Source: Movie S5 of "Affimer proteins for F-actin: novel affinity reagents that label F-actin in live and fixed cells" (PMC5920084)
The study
Affimers are small (about 100 amino acids) synthetic non-antibody binding proteins. The authors picked Affimers from a phage library screened against F-actin, and test them as possible reagents for imaging the actin cytoskeleton, alongside the existing live-cell probes Lifeact and F-tractin.

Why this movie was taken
It is one of five time-lapse movies, one per probe, of live B16 cells (mouse melanoma line) transfected with a fluorescent fusion protein. The supplement list gives this one as eGFP-Affimer 24; the main text numbers the movies in a different order (its Movie 5 is Lifeact), so the probe is not fully certain. Single panel, one channel in greyscale: brightness reports the eGFP-tagged probe. No drug or stimulus is described. Zeiss 880 Airyscan confocal, 30 frames, one every 10 s, about 4 min 50 s in total; clock (min:s) top left. Scale bar (top right) 2 µm.

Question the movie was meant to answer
Where in the living cell is the tagged probe found, and do the structures it marks change over time, and if so how and where?

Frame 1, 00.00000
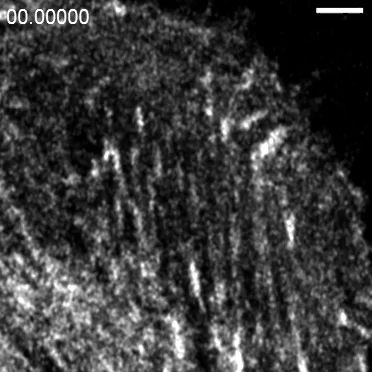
This is the flattened margin of a live B16 melanoma cell, where actin filaments push, pull and anchor the cell. In such cells generally, Arp2/3-branched networks polymerise against the leading membrane and flow rearward, while behind them myosin II tensions bundled filaments whose ends are held by integrin adhesions. The eGFP probe, listed as Affimer 24 but not certain, is expected to bind filaments reversibly, so its brightness combines filament density, the probe's preference for certain actin structures, and unbound probe in the cytoplasm. The movie asks which structures it marks and whether they still remodel with it bound.

At the start, the cell shows a broad, spread margin with a weakly labelled, fine-grained meshwork and no strong continuous band at its edge. Behind this, roughly parallel, faint bundles run inward from the periphery, probably stress fibres. The strongest signal sits in short segments about 1–2 µm long: a wide and a narrower oblique one near the edge, a lone inward-pointing one about 3 µm behind the edge, and others in line with the bundles. They may be dense fibre ends at focal adhesions, though no adhesion marker confirms this. The brighter, mottled interior could reflect thicker cytoplasm with free probe or a denser actin mesh. One frame cannot show whether the margin is advancing or the bundles are turning over.

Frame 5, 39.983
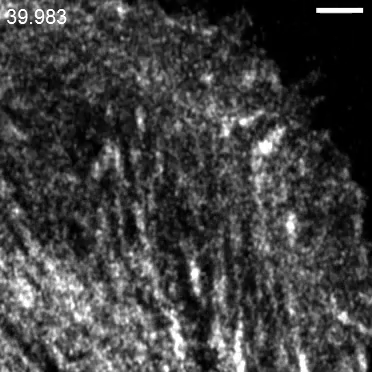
The cell keeps its anchoring structures in place while one stretch of its margin pushes out. Outside the wide oblique segment, about 2 µm of edge advances by roughly 0.6 µm within 20 s and holds there, while the neighbouring margin moves 0.2 µm or less. A local burst of polymerisation against the membrane would do this, as in lamellipodia of other cells, although the bulge carries no strong actin rim here.

Behind it, over 40 s most bright segments stay at the same sites with the same orientation, as expected of filament ends held at adhesions, most of which are stationary at the leading edge of other cells (PMC2535565). They are not inert: the wide oblique segment concentrates toward its inner end, and the deep segment among the parallel bundles dims along its inward tail, so filaments or bound probe are probably being redistributed locally. The mesh a few micrometres behind the edge also begins to brighten, by about a third along its clearest stretch.

The margin bears thin, spiky projections that become clear within 10–20 s and persist. They could be filopodia or retraction fibres, since their tips show no clear growth. The finest mesh changes pattern from frame to frame, too fast at 10 s sampling to separate movement from noise, so rearward flow cannot be claimed.

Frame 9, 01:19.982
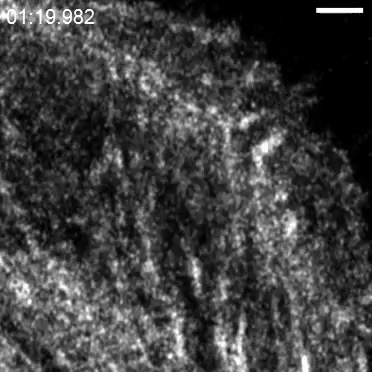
The cell's bundles and anchor-like sites all lose contrast together while mesh builds up behind the margin. The short segment at the outer end of the inner parallel bundles dims from about 0:50 and by 1:20 is only a diffuse trace. Neighbouring bundles lose definition, and the oblique, deep and lone segments fade more mildly without leaving their sites. This could mean bundles loosening or losing filaments, but so shared a fading is also what a focus shift away from the ventral surface would give.

The mesh continues the rise that began within the first 20 s: in a diffuse band parallel to the edge and 3–4 µm behind it, signal is now about 70% above its starting level along the clearest stretch. Actin may be gathering there into an arc-like network; in other cells arcs form from filament arrays at the boundary between lamellipodium and lamella (PMC4714978). A focal plane sitting higher in a thicker part of the cell would also brighten this band as the ventral bundles fade.

The bulge in the margin reaches about 0.7–0.8 µm beyond its starting position by 0:50 and then holds, so that burst of protrusion has stalled. The rest of the edge stays put, and its spikes do not grow.

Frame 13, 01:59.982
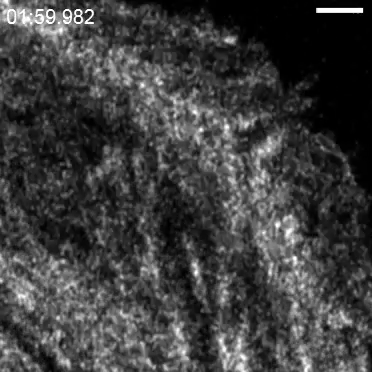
The cell now shows a broad arc of mesh behind its margin while its anchor-like segments weaken further. The band becomes more continuous by 2:00 and nearly twice as bright as at the start along its clearest stretch, separating a sparser peripheral zone from the interior; the oblique segments lie at its outer border. In other spreading cells the boundary between fast-flowing lamellipodium and slower lamella runs through the ends of radial fibres, probably at adhesions (PMC2535565), so this could be such a boundary. The arc shows no clear inward displacement, which does not favour actin being swept rearward into it.

The wide oblique segment keeps its site and orientation but dims, most at its outer end, and the second oblique and deep segments also fall to about half their early contrast. The lone segment behind the edge broadens and dissolves into the arc. Loosening of bundles could explain this, but a simultaneous loss of sharpness across the field makes gradual defocus at least as likely; surviving spikes do not exclude a small change of plane.

The margin holds its bulge, and a thin curved filamentous line becomes distinct along its rim by 2:00, perhaps a small fold or cortical bundle at a protrusion that has stopped advancing.

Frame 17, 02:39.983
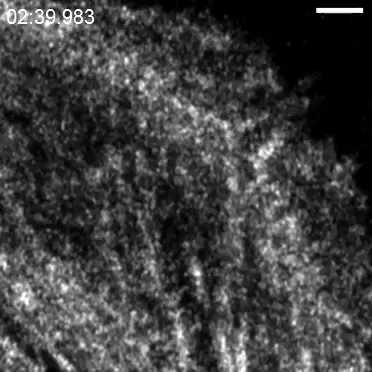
The cell keeps its arc and most of its anchor-like sites, and the bulge in its margin begins to withdraw. The arc stays at nearly the same brightness and place from 2:00 to 2:40, so it neither consolidates further nor travels inward. The wide oblique segment brightens again by 2:20 and stays distinct at the same site, so its dimming was at least partly reversible; filament recruitment, tighter bundling, probe rebinding or a small focus change could each restore it. The lone segment behind the edge remains only a diffuse patch.

Several outer bundle ends have crept inward by about 0.2 µm since 1:20, including the tip of the inward-running bundle beside the second oblique segment, whereas the deep segment has not followed. That difference argues against simple sample drift. Myosin-driven contraction or slow flow could pull the ends; the rate, roughly 0.15 µm per minute, lies within the slow range reported for the lamella of other cells (0.05–2.5 µm per minute, PMC2535565). Blurring makes this tentative.

At the margin, the curved line shrinks to a short remnant by 2:10 and is then lost as the bulge pulls back by about 0.25–0.3 µm. This fits a membrane fold or ruffle at a failed protrusion better than a stable cortical bundle.

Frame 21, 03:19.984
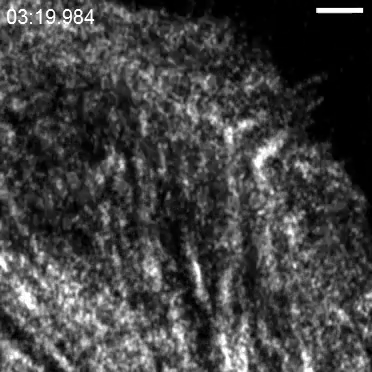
The cell again shows ordered bundles running back from its margin, while the arc-like mesh loses contrast. From about 2:50 the deep segment sharpens, a line of signal running inward from the arc becomes traceable by 3:00–3:10, and the second oblique segment, weak since about 2:00, stands out again beside the wide one. Both oblique segments now join inward-running bundles at their inner ends, and the inner arm of the wide one is brighter than at the start, so its bend is plainer. Adhesion-anchored stress fibres could look like this, though adhesions remain unmarked.

Bundles return close to their old sites as mesh fades, reversing the change seen around 1:20–2:00. Reassembly or renewed myosin tension could do this, but return of focus to the ventral surface is simpler. Two changes fit a pure focus return less well: the lone segment behind the edge does not re-form, and parallel oblique bundles in the thick interior become more ordered than they were at the start.

At the margin, the longest spike reaches about 0.5 µm farther out by 3:10–3:20, back to roughly its early length, so re-extension or renewed visibility is possible. The bulge meanwhile withdraws by a further 0.2 µm or so, which would also leave fibres exposed. A faint new patch appears between the wide segment and this retreating edge.

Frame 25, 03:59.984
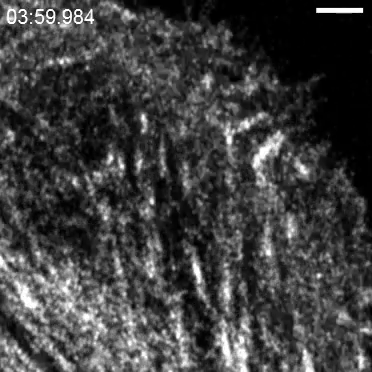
The cell now shows a row of short, roughly parallel actin bundles behind its margin, more like separate anchored fibre ends than a continuous arc. From about 3:30 to 3:40 several segments about 1 µm long sharpen just inside the former arc and hold position to 4:00, while the mesh between them darkens. Local bundling under myosin tension could do this, but sharpening across so wide an area still fits focus settling on the ventral surface.

The second oblique segment is harder to explain by focus alone: it lengthens outward by roughly 0.4 µm from about 3:30, and at its inner end meets an inward-running bundle in a fork that was an open gap at the start. Filaments are probably being added or bundled there. The wide segment beside it barely changes. The patch between it and the edge builds up into a compact, elongated spot, distinct from about 3:40, possibly a young adhesion-linked bundle. It forms where the margin has withdrawn almost to its starting position.

Toward the side of the field, a thin edge-parallel line marks the inner border of the former arc, clearest at 3:30 and 4:00 and fainter between, perhaps a transverse bundle. The margin as a whole makes no clear advance.

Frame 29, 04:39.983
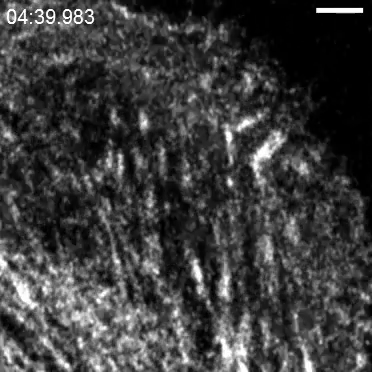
The cell keeps its main anchor-like sites while the junction between two of its bundles loosens briefly. The wide oblique segment holds its place and width, as an adhesion-held filament end would. Beside it, signal in the fork thins at 4:20 and leaves a dark gap at 4:30 between the second oblique segment and the inward-running bundle, but is partly restored by 4:40. Both bundles stay as bright as before, so a fluctuation of filaments, crosslinks or bound probe at the junction is likelier than lasting separation.

Deeper in, a thin bundle about 3 µm long becomes continuous by 4:30–4:40, where only fragments were visible in the preceding frames. Fragments aligning or joining under myosin tension would do this, although a small focus change could also reveal it.

The edge-parallel line weakens around 4:20 but is still there at 4:40, now for over a minute in the same place, which strengthens the reading of a real transverse bundle. The compact patch near the edge also persists as a short elongated spot, about a minute after it became distinct, so a young adhesion-linked bundle remains possible. The longest spike is no longer distinct at full length by 4:20–4:30, and the edge nearby is back at about its starting position.

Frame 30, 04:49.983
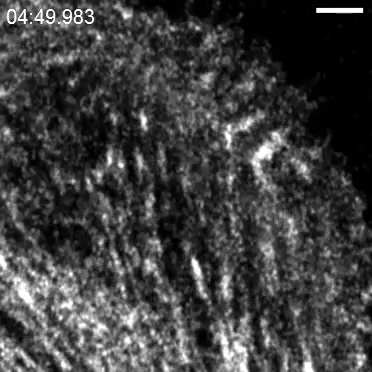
The cell ends the movie with its main bundle ends still in place, while the labelled actin along them shifts within 10 s. The thin deep bundle that had just become continuous is beaded and irregular again along the same path. Its continuity was therefore brief, which weakens the idea of fragments joining under myosin tension; noise, focus or flickering filament density explains it as well.

At the fork, signal bridges the gap more fully again, so the two bundles still meet, and the inward-running bundle loses the inner part of its bright stretch. The wide oblique segment concentrates toward its inner end. The edge-parallel line and the patch near the edge are both still present.

Over nearly five minutes, the probe marks mesh, bundles and anchor-like segments without a strong band at the margin. Most segment positions outlast their changing brightness, within about 0.3 µm, consistent with exchange at held sites; the lone segment behind the edge is the exception, having dimmed without recovering. Filament turnover and probe exchange cannot be told apart here. In the study's bleaching movie listed for the same probe, however, only about a third of the lost signal returned in 47 s, so wholesale probe exchange is unlikely to cause flicker over 10 s.

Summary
At the spread margin of this melanoma cell, a fine actin mesh overlies or surrounds bundles that run inward from short, bright segments, probably fibre ends held at adhesions. In other cells, myosin II tensions such bundles while integrin adhesions hold their ends.

At 0:00 the bundles and segments are distinct. From about 0:20 mesh brightens in a diffuse band 3–4 µm behind the edge, nearly doubling along its clearest stretch by 2:00, while all bundles and segments lose contrast together. This arc persists to about 2:50 without clear inward travel. From about 2:50 to 4:00 the bundles sharpen again near their old sites while the mesh darkens, and this largely holds to 4:50.

Most segments stay within about 0.3 µm of their starting sites. One stretch of margin outside the wide oblique segment pushes out about 0.7–0.8 µm by 0:50, holds to about 2:10 and then withdraws to its starting position, with no net advance. Focus drift could explain much of the mesh-bundle swing, so actin remodelling is only one reading of it.

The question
The movie answers this partly. The probe marks a fine mesh, inward-running bundles, short bright segments near their ends and thin marginal spikes, with no strong continuous band at the edge (clearest at 0:00, 4:00 and 4:50). The bundles' fading and return is ambiguous because it is shared across the field. Other changes are local and not simply undone when sharpness returns: the lone segment about 3 µm behind the edge dissolves by 2:00 and stays weak, a new short patch forms near the edge from about 3:10 and lasts, the second oblique segment lengthens and joins an inward-running bundle (by 4:00), and the marginal bulge comes and goes. So the marked structures probably do remodel.

One channel cannot identify adhesions or show how completely the probe labels F-actin. The probe's identity remains uncertain. In the study's bleaching movie listed for the same probe, only about a third of the lost signal returned in 47 s. Exchange therefore seems slow relative to the 10 s frame interval, but could contribute over minutes.

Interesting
First, neighbouring segments have different fates. The short segment at the outer end of the inner bundles fades by 1:20 and is back within about 0.3 µm by 4:00, whereas the lone segment nearer the edge never re-forms and a new patch appears closer to the edge. Focus may hide and reveal the first, but this pattern suggests that one anchor was lost and another gained. Confidence is moderate in the pattern, low in the cause. Co-imaging paxillin with TIRF or short z-stacks would test this.

Second, the inner arm of the wide oblique segment brightens, so it becomes more visibly bent where it joins an inward-running bundle (4:00, 4:50). Forces from differently oriented bundles may meet there. The shape is fairly clear, the mechanics a guess. Traction-force imaging, or laser-cutting one arm, would test it.

Third, the margin lacks a strong band even where it protrudes (0:00–0:50), although protrusive edges are often actin-rich; only a thin rim line shows there, around 2:00. The cell in Movie S3, listed as Affimer 6, has a continuous bright rim. The probe may therefore bind branched or fast-renewing actin poorly, or this cell may simply have little of it. Confidence in the weak signal is moderate, in its cause low. Co-expressing Lifeact, or fixing the same cell and staining with phalloidin, would separate these.

